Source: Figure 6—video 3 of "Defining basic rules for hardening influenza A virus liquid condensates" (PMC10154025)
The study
The authors change temperature, the amount of inclusion components, or the interactions between viral ribonucleoproteins (vRNPs, viral RNA coated with nucleoprotein, NP) in infected cells, and ask how the cytosolic viral inclusions respond. For the last of these they use nucleozin, a drug that binds NP.

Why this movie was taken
It is the vehicle control (DMSO, no nucleozin) of a photoactivation experiment. A549 human lung cells were infected with PR8 virus, co-transfected with cherry-NP and photoactivatable GFP-NP, and filmed live after 12 h of infection. A 405 nm laser activates the GFP-NP in one region. Only the cherry-NP channel is shown (red, a proxy for vRNPs), used as the reference for the GFP signal, which is in a separate movie. The circle is probably the photoactivated region; the paper does not say so for this file. One frame per second; the printed clock runs from 0 to 2 min 6 s. The scale bar is labelled 50 µm, which looks too large for a cell of this type, so do not rely on it.

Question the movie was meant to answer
How is cherry-NP distributed in the cell, and what does its signal do over about 2 min, inside and outside the circle?

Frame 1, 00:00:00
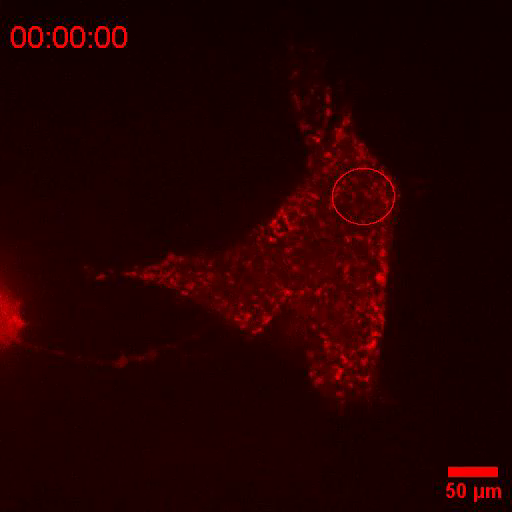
Late in influenza infection, the A549 cell is collecting newly made viral genomes in its cytosol. Each vRNP is a viral RNA segment coated with NP and carrying the polymerase. Other work shows that vRNPs made in the nucleus are exported, bind Rab11a on recycling-type vesicles and concentrate in inclusions near ER exit sites. These inclusions behave like liquid condensates and are thought to help the eight different segments meet before they travel to the plasma membrane for budding.

Here cherry-NP marks many small, separate inclusions throughout the cell body and out into its tapering extensions, crowded along several margins and at the tips. A weaker diffuse signal lies between them, perhaps free NP, small vRNP complexes or out-of-focus inclusions. No strongly labelled nucleus stands out, which fits NP being largely cytosolic at this stage, though the focal plane could also miss it. A neighbouring cell is much brighter, probably because it expresses more cherry-NP, and a thin, beaded process extends from it.

The probable activation region holds the same kind of puncta, somewhat dimmer than those at the margins. With no drug holding NP together, the experiment asks whether material moves between inclusions. Cherry-NP labels the whole population, so exchange could leave its overall pattern unchanged.

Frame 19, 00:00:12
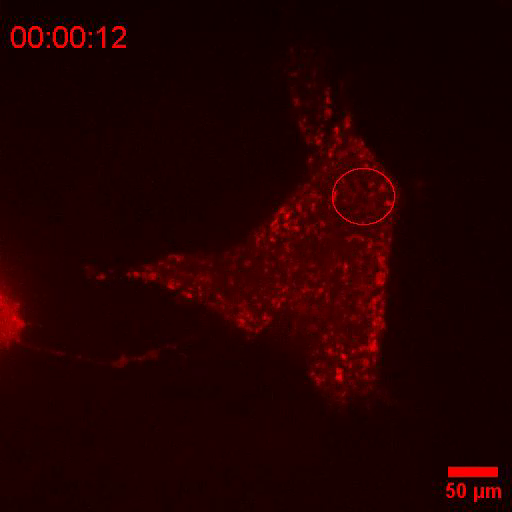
The inclusions are being reshuffled locally while the cell's overall distribution of vRNPs holds. Within 12 s the fine pattern of cherry-NP puncta changes through much of the cell body, and the line of inclusions along the notch between the two lower lobes becomes fainter, although the row farther in stays populated. Not everything moves: about two in five puncta at 12 s lie where one lay at 0 s, against fewer than one in ten by chance, and they are not confined to the long straight edge.

This mixture fits small inclusions jostling in the cytosol, probably with some carried by Rab11a vesicles along microtubules and others held near ER or at the cell edge. Puncta also drift in and out of focus, and at this spacing I cannot follow individual ones well enough to claim fusion, fission or directed transport.

The companion GFP-NP movie shows that the 405 nm light reaches the circle at about 6 s. Cherry-NP there does not drop with the pulse; it falls about 4% by 12 s, as it does elsewhere in the cell, so activation has not visibly depleted the reference signal.

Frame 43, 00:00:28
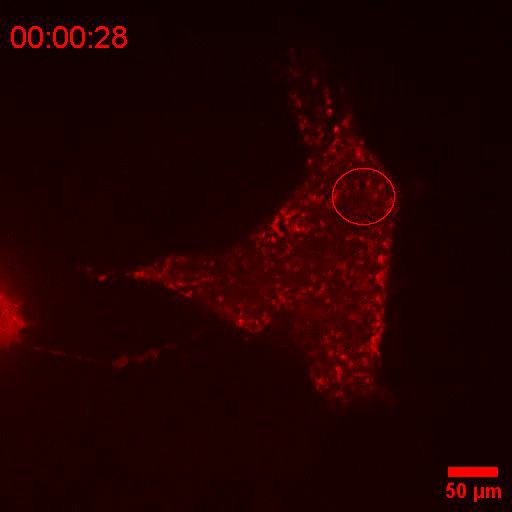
The infected cell keeps its vRNPs in the same territories: individual inclusions keep shifting, yet no region visibly gains or loses much NP relative to the others over these 16 s. The straight edge, the concave margin and the lobe tips stay crowded, and the cell outline barely moves, so the reshuffling is mostly inside the cytoplasm. Dense margins that persist despite mobile contents suggest that inclusions are either held there or replaced about as fast as they leave. In the upper extension, inclusions keep to two rows along its sides, as at the start, which favours a lasting structure there, perhaps microtubules or membrane. The signal has fallen about 8% since 0 s, evenly enough to look like bleaching.

By 28 s some signal in the side extension looks drawn out along its length. This could be inclusions lined up or moving along microtubules, but closely spaced puncta blurred together would look the same.

Within the circle, the upper half carries about a fifth more cherry-NP than the lower half, little more than at 0 s, so this is mostly an existing local difference in NP or cell thickness rather than a new shift.

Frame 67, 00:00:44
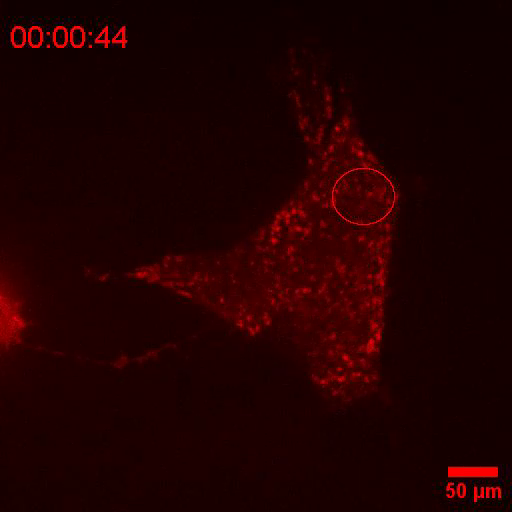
The vRNP inclusions keep exchanging neighbours while the cell holds the same overall arrangement to 44 s. Along the concave margin, cherry-NP that formed short curved strands at 28 s reads mostly as separate round puncta by 44 s, with the change emerging gradually. Inclusions that were touching or lined up have probably moved apart, as expected if they associate only loosely without drug. Less motion blur or a small focus change could give the same appearance, so I would not call it fission. The cluster at the tip of the shorter lower lobe also changes its internal pattern but stays in place. Overall about a quarter of the puncta keep a punctum at their position through these 16 s, far more than chance, so a slow subset sits among the mobile ones.

In the side extension, narrow streaks appear at about 28 to 30 s, are lost, and reappear at about 44 s. Image compression may draw them out, so they do not show a track; a bright punctum on the lower edge is what persists.

In the circle, the upper half remains richer in cherry-NP throughout. Cherry-NP still shows no selective loss there.

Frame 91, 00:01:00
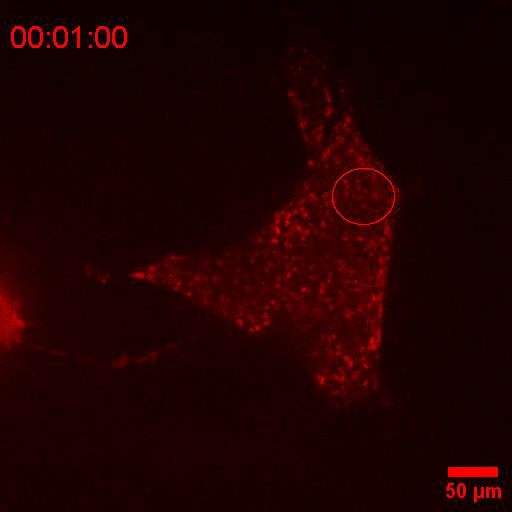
The infected cell still keeps its vRNPs in the same territories at one minute, while some local alignments of inclusions form and dissolve within seconds. In the side extension, the streaked cherry-NP of 44 s is gone soon afterwards and reads as scattered puncta, so any alignment there was brief; a focus change or compression could also erase streaks.

Along the straight edge, cherry-NP reads more as a thin line by 60 s, but its brightest spots keep nearly the same positions, so the change is more in how well they are resolved than in lasting recruitment to the membrane. In the upper extension the two rows of inclusions along its sides remain, so alignment can also be stable. The concave-margin cluster persists despite internal rearrangement, again consistent with local retention or balanced exchange.

Inside the circle, small puncta remain spread throughout. Cherry-NP has dimmed smoothly since 0 s, by about 16% outside the circle and 13% inside, and somewhat more in the brighter neighbour. A loss shared by both cells, with the pattern intact, is best read as bleaching rather than vRNPs leaving.

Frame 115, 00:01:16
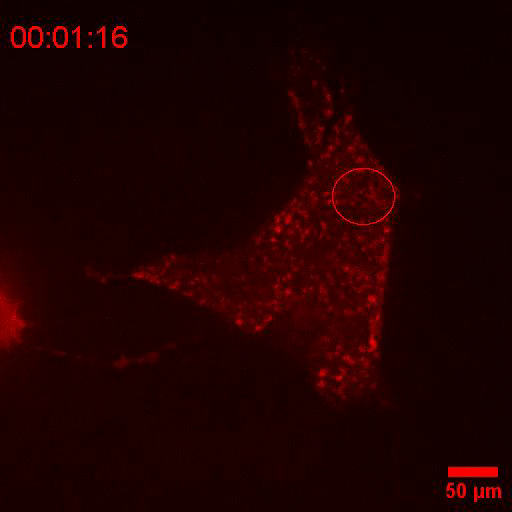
The infected cell keeps its vRNPs in the same broad arrangement at 76 s, while inclusions regroup within each territory. In the short lower lobe, distinct cherry-NP puncta become fewer, yet the lobe keeps its share of the cell's signal, so its NP has probably gone into fainter, merged or defocused puncta rather than left. One bright punctum stays close to the tip from about 60 s. The line along the notch strengthens again by about 68 s. Because it had faded early in the movie, inclusions probably revisit a favoured path or structure there, such as microtubules or ER, although refocusing could also restore it.

Along the straight edge, bright inclusions remain grouped in the lower part. The rows along both sides of the upper extension are still in place, so brief and lasting alignments coexist in this cell. About three in ten puncta hold their positions through these 16 s.

Within the circle, the excess of cherry-NP in the upper half disappears between about 64 and 72 s and the lower half becomes slightly richer. The region's total does not change abruptly, which suggests inclusions moved within it or a small tilt of focus, not a net loss.

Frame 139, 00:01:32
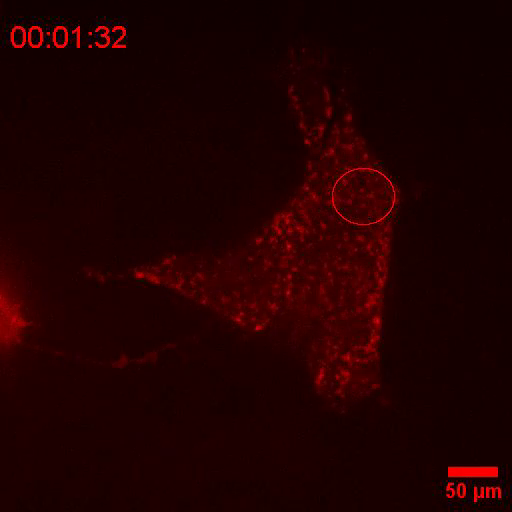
The infected cell keeps its vRNPs in the same territories at 92 s, and reshuffling continues around inclusions that are held. At the short lobe's tip, the bright cherry-NP punctum stays in place and stands out more strongly against its surroundings, while the pattern behind it changes. That favours local retention, perhaps tethering to cortex or membrane, although a small group of inclusions renewed in one place could look the same.

Along the straight edge, the elongated bright group in the lower part loosens into a beaded chain, and that part begins to dim faster than the rest of the cell. Some inclusions may be redistributing from there, or that part of the edge may be leaving focus. The concave-margin cluster changes internally but persists. Across 92 s the inclusions remain small and numerous, with no sign of progressive coarsening, as expected if loose contacts, transport and separation stay in balance without drug.

Inside the circle, an inclusion settles near the middle at about 80 s, is brightest around 84 to 88 s and is fainter but still present at 92 s. Cherry-NP there shows no abrupt gain or loss beyond the shared dimming.

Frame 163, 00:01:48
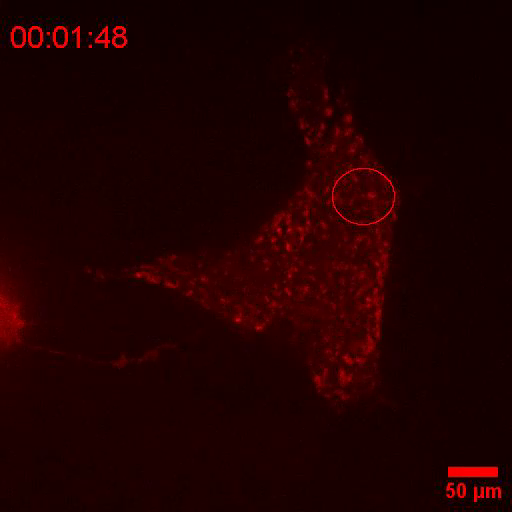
The infected cell keeps its vRNPs in the same territories at 108 s, with mobile and retained inclusions side by side. Roughly a quarter of the puncta hold a position through these 16 s, about ten times the chance level, so retention is widespread. The tip of the short lower lobe gives the clearest case: its bright cherry-NP punctum stays almost in place while the pattern behind it keeps changing. Tethering to cortex, membrane or ER could hold such inclusions, as could simple crowding.

The rows of inclusions along the sides of the upper extension also remain, even as individual puncta in them change shape. Along the straight edge, the beaded chain tightens into a smoother line by about 105 s, while its lower part is dimmer relative to the cell than at 76 s. At the longer lobe's end, inclusions group into a few patches, but a grouping this brief is not evidence of coarsening.

Within the circle, the inclusion that settled near the middle at about 80 s is still there and stands out again from about 104 s, so it is held rather than newly arrived. Cherry-NP there shows no overall build-up or depletion beyond the shared dimming.

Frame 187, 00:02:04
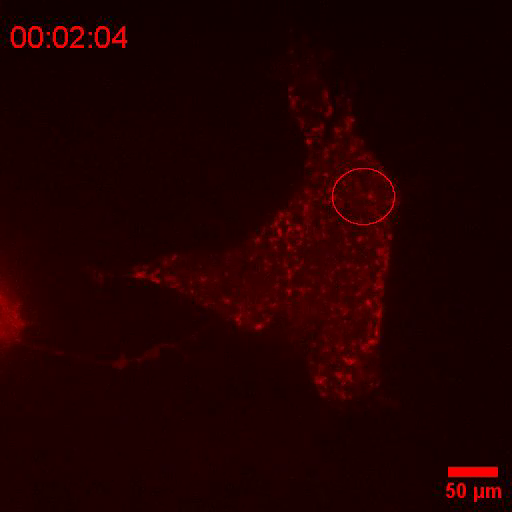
The infected cell ends the two minutes with its vRNPs still spread through the body and extensions, and with both mobile and retained inclusions. The cherry-NP punctum at the short lobe's tip is still there, so something has held that position for about a minute. The punctum near the middle of the circle has stayed almost in place for about 40 s. It is better read as a locally held inclusion, perhaps near ER, than as one passing through, and slow inclusions are not confined to the cell's edges.

Around these, regrouping continues. The patches in the longer lobe separate into smaller puncta, so they were not coarsening. The rows along the upper extension keep their places, now two minutes old as an arrangement although not necessarily made of the same inclusions.

Cherry-NP has fallen by about 28% outside the circle and 22% inside since 0 s. The circle's loss lies within the range of other patches of this cell, so it shows no selective gain or loss. This reference cannot show whether vRNPs exchange between inclusions, because it labels all of them; that needs the photoactivated GFP-NP.

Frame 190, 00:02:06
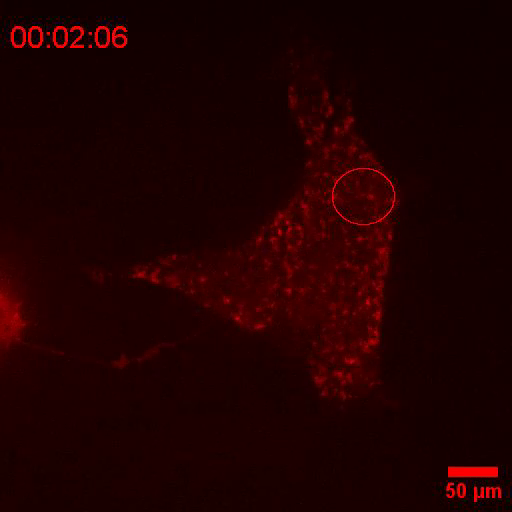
The infected cell makes no new large-scale change in these last 2 s, and the short interval shows how local most movement is. Across the movie, about three quarters of cherry-NP puncta, and four fifths of the brighter ones, have a match from one second to the next within a quarter of their usual spacing. The reshuffling seen over 16 s is therefore probably built up mostly from small steps. Fast carriers would be missed: other work measured intermittent vRNP transport at about 1.5 µm/s along microtubules [PMC3120830], which in a cell of ordinary size would carry an inclusion about one spacing per frame.

Near the concave margin, several puncta keep a ring-like arrangement throughout, perhaps around a rounded organelle, though chance spacing could look the same. Along the straight edge, the smooth line breaks into separate puncta again, a brief alignment or a focus change.

The held punctum in the circle remains. The cell and its neighbour brighten together by a few percent over the final seconds, so this is probably focus or illumination rather than new NP. Over the whole movie cherry-NP stays punctate and widely distributed; it dims everywhere, without selective depletion inside the circle or build-up outside it.

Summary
Late in infection, vRNPs leave the nucleus and, as other work shows, use Rab11a vesicles to gather in liquid-like inclusions near ER exit sites [PMC6456594], where the eight genome segments are thought to meet. In this vehicle-treated cell, cherry-NP marks many small inclusions throughout the body and extensions at 0 s, densest along several margins and at the tips. Their local pattern has partly changed by 12 s and keeps changing to 126 s, while the cell outline and the crowded territories persist. Mobile and retained inclusions are mixed throughout: about three quarters of puncta have a match one second later within a quarter of their spacing, about two fifths after 16 s and one fifth after 60 s, against under one tenth by chance. Some alignments are brief, as along the straight edge; the rows along the upper extension last the whole movie. Inclusions do not progressively coarsen. Mobility probably combines jostling, vesicle transport and tethering, although focus changes contribute. In the paper's nucleozin movie the cherry-NP pattern changes more slowly, as expected for hardened inclusions, but that is another cell with larger inclusions.

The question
Cherry-NP is punctate and widespread, over a weaker diffuse signal, with no strongly labelled nucleus. Its signal falls smoothly by about 27% outside the circle and 20% inside by 126 s, and by about 31% in the neighbour; equal-sized patches elsewhere in the cell vary as much as the circle does. A shared, gradual loss with the pattern intact is best read as bleaching. The lower straight edge dims about a fifth more than the cell, through redistribution or focus. Inside the circle, puncta rearrange, with more signal in the upper half until about 64 s and slightly more in the lower half from about 72 s, but no drop accompanies the 405 nm pulse. The movie thus answers both parts, distribution and signal. It cannot show exchange between inclusions, because cherry-NP labels the whole population. The companion GFP-NP movie of this cell confirms that the circle is the activated region: GFP-NP appears there at about 6 s, falls to roughly half by 28 s, and rises by about half in the adjacent cytoplasm over the same time, so NP does leave the circle. Bleaching was not corrected, and free NP could contribute.

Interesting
1. The brighter neighbour extends a thin process toward this cell, and an NP-bright swelling stays at nearly the same place on it from 0 to 126 s. In several frames its faint far end reaches, or nearly reaches, this cell's margin near the short lobe. It could be a retraction fibre or an intercellular bridge; other work reports vRNPs with Rab11a in such connections between A549 cells [PMC8443049]. The swelling is clear, but continuity or transfer is not. Membrane and actin labels, plus photoactivation in the neighbour, would test this.

2. Inclusions at the short lobe's tip (from about 60 s) and inside the circle (from about 80 s) stay put while others rearrange, and the circle one also appears in the GFP-NP movie. Together with the lasting rows in the upper extension, this suggests local tethering. I am fairly sure of the retention, but not of its cause. Fast volumetric tracking with ER, Rab11a and cortex markers, with and without nocodazole, which greatly reduced inclusion fusion and fission in other work [PMC6456594], would test it.

3. Puncta near the concave margin form a ring from about 118 to 126 s, perhaps around a rounded organelle. Confidence is low, since chance spacing could look the same. Co-imaging endosome, lysosome and lipid-droplet markers would test it.

